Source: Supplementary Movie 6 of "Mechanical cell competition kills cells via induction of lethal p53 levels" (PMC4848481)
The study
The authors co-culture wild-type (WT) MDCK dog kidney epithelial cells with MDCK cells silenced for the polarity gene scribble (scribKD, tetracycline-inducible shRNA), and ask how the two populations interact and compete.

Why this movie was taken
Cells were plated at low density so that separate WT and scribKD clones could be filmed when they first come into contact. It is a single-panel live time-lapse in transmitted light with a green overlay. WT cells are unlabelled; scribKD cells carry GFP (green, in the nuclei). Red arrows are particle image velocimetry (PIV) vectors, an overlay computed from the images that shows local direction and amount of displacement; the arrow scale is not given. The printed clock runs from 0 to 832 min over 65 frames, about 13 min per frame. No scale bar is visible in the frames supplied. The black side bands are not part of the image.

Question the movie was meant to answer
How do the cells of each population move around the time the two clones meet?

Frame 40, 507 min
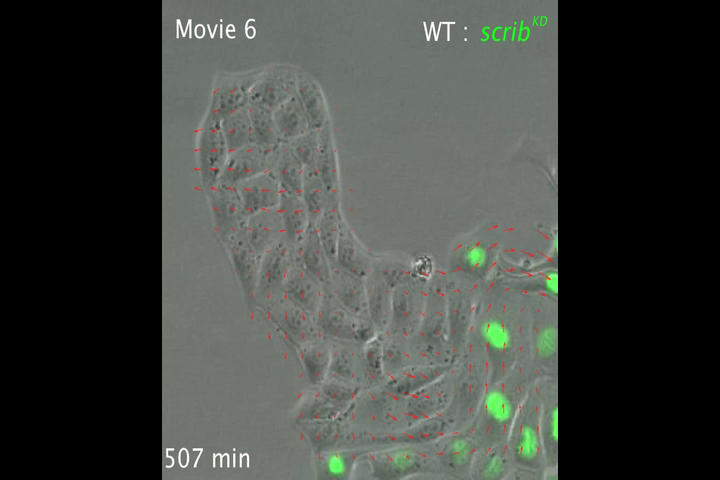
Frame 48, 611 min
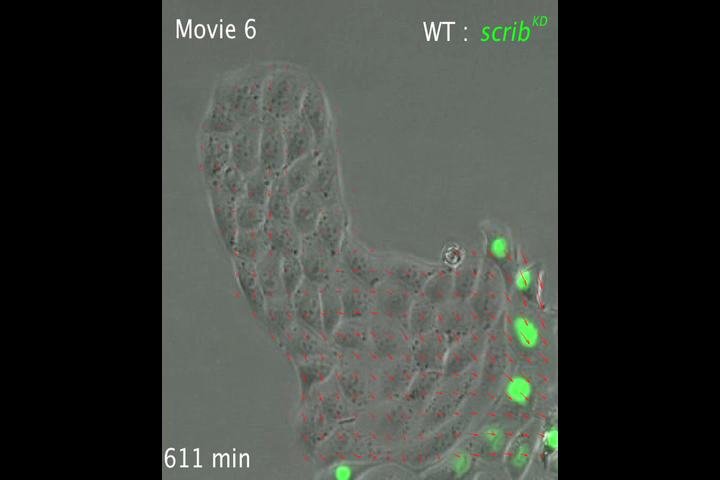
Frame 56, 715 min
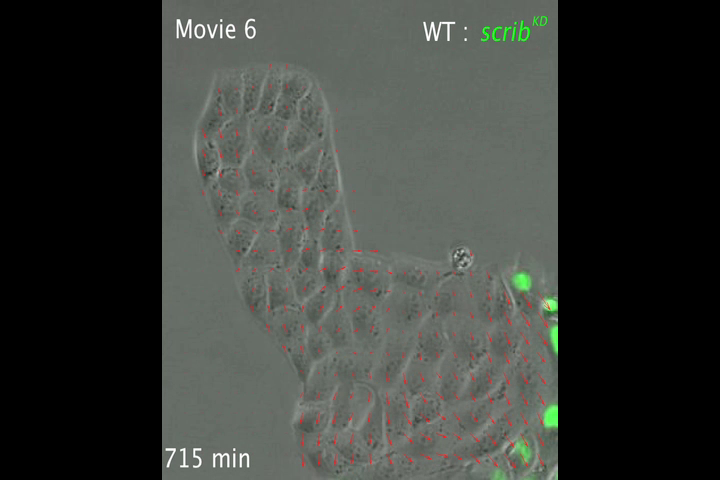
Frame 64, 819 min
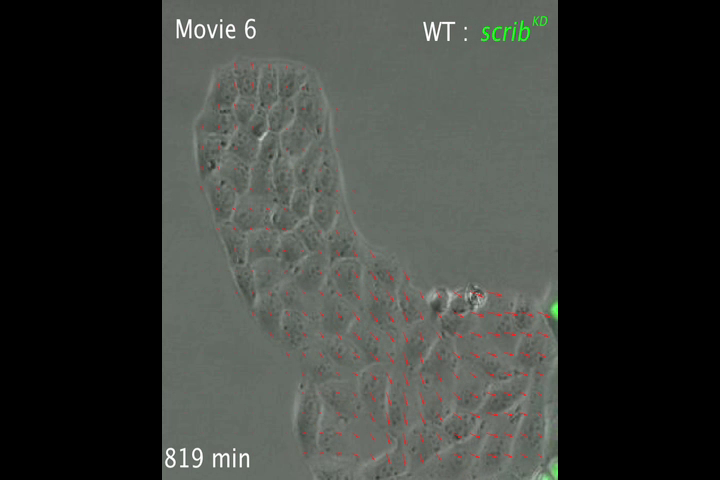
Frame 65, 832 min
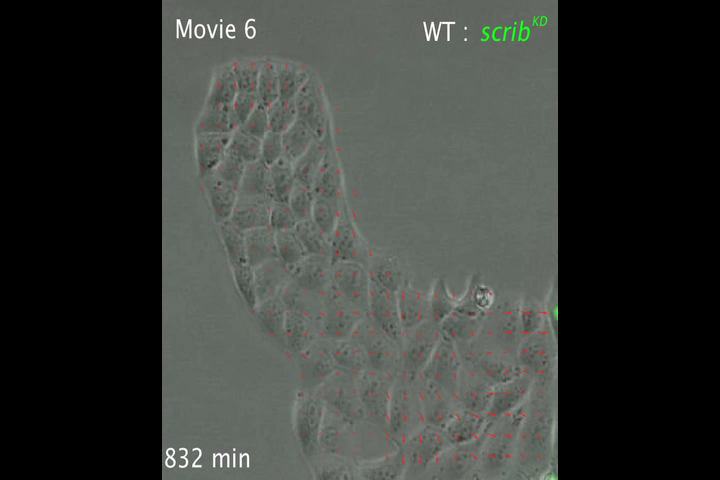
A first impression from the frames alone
A smooth, granule-poor oval appears inside the WT sheet and enlarges. Seen: after a bright wall or slit at about 663-689 min, a clear oval with a smooth rim stands out by 702-715 min, looks larger at 754 min, and leaves a broad, smooth, faintly bounded patch by 819-832 min. Surrounding WT cells stay granular. The notes do not describe it. Inference: it lies close to where displacements diverge between the arm and the advancing body, so it may be an extremely thinned cell or a small tear opened by tension. MDCK sheets can also form fluid domes or vacuoles, and a daughter cell re-spreading after division is a plain alternative. If it is a tear or thinned cell, it marks where the sheet carries most strain.

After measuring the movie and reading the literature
A clear gap opens inside a cell sheet
Once in this movie, a bright new wall in the middle of an apparently dividing wild-type cell split into a cell-sized clear patch that came to look like bare dish, while about five other divisions in the same clone did not open.

What cannot be settled comes first. Wild-type cells carry no nuclear or membrane label and there is no z-stack, so gap, thinned cell and fluid pocket cannot be told apart for certain. No stress was measured, so the cause is untested. This is one event, and about five of six divisions viewed in the same clone did not open.

The oval itself is real. At 650 min the site is a cell between two walls. At 663 min a bright new wall stands midway between them, at x=357 between 339 and 378, with dark granular halves on both sides. A division is the simplest source of a new mid-cell wall, but rounding was mild. At 702 min the wall has become two rims around a clear interior. The oval is therefore the space between the presumed sisters, not one of them.

It enlarges from about 350 px² at 702 min to 1213 at 741, holds near that to 767, and reaches 1469 at 780 min. For the first half hour its interior texture is ordinary for the sheet (15-49% of sheet spots as smooth). At 741-780 min it equals bare dish (0.57-0.82 against 0.79-0.89), and 0 of 4000 sheet spots per frame were as smooth. With the bright edge and lack of granules, a gap to the substrate is the best reading for those frames, at about 0.7. A very thin lamella remains possible because I measured no known lamella as a control. Later the upper-left rim is lost and a smooth patch remains at 832 min. This looks like partial covering by neighbours, but only by eye; the thresholded smooth area did not shrink steadily.

The first reader's strain idea has mixed support. Divergence at the site ranked at the 90th-100th percentile of sheet positions from 663 to 715 min, but at the 60th, 4th and 76th before that, and at 65-100 later. The high values coincide with cytokinesis and the opening itself. The site did not stand out as a strain focus beforehand.

Two divisions at the arm's apex, one at the front, one in the arm and one at the neck showed no hole over the frames viewed. Movies 4, 5, 7, 8 and 9 gave no usable test.

The source paper uses Movie 6 for the timing of migration; Fig. 2j stops at 196 min. Supplementary figure pages were not viewed. Spontaneous holes in MDCK sheets are known, and division is not required for them. What remains new is the location of one opening.

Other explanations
1. Extremely thinned cell or lamella, 0.17. For: thin lamellae can be nearly invisible in transmitted light and no lamella control was measured. Against: no nucleus or granules, and a nearly complete bright rim at f59-60.
2. Fluid pocket, vacuole or blister between the cells, 0.12, likelier as an early stage. For: intermediate texture at f55-57. Against: interior equals background by f59.
3. The oval is itself a re-spreading daughter, 0.02. A division probably does come just before, which the first reader named as refuting, but the oval lies between the two granular halves.
4. Gap without a division (ordinary junction splitting), about 0.2 as the origin. For: no nuclear label, mild rounding. Against: the wall was absent at f51 and present at f52.
5. Death or extrusion, <0.05: no rounded debris seen at the site.
6. Display or PIV artefact, <0.02.

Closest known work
Nearest opened: PMC13469578 (keyword passages). Same: spontaneous holes inside MDCK monolayers under self-generated stress. Differs: modelling, low friction or soft substrates; it cites mitomycin-C experiments showing division is not a necessary condition.
PMC11525174 (opened, keyword passages): stretched suspended MDCK monolayers crack along cell interfaces, some in the bulk. Differs: imposed stretch; few divisions.
PMC7614076 (Sonam et al.): not opened, known here only as cited in a check.
PMC4822036 (abstract only): cleavage site of MDCK cysts initiates a lumen; 3D and apical, not a gap to substrate.
What is left as new is only the position of one opening, at a presumed sister-sister wall in a clone moving after heterotypic contact. My ten searches returned no paper describing that, which is weak evidence.

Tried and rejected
Texture at misread centres discarded and repeated. Rim tracing failed at f54, f56 and f57. The enclosed-hole detector flagged many spots in the main movie and in Movies 4 and 7 and was not validated, so its counts are not used. The low-texture component leaks beyond the rim and is not used for growth or closure. A hand-drawn rim area run was not executed (call limit). Divergence could not separate tension from cytokinesis and opening. No pixel calibration was made, so sizes are in pixels. Other divisions were identified by eye, for about 3-8 frames each, not scored blind; I did not count all divisions in the movie.

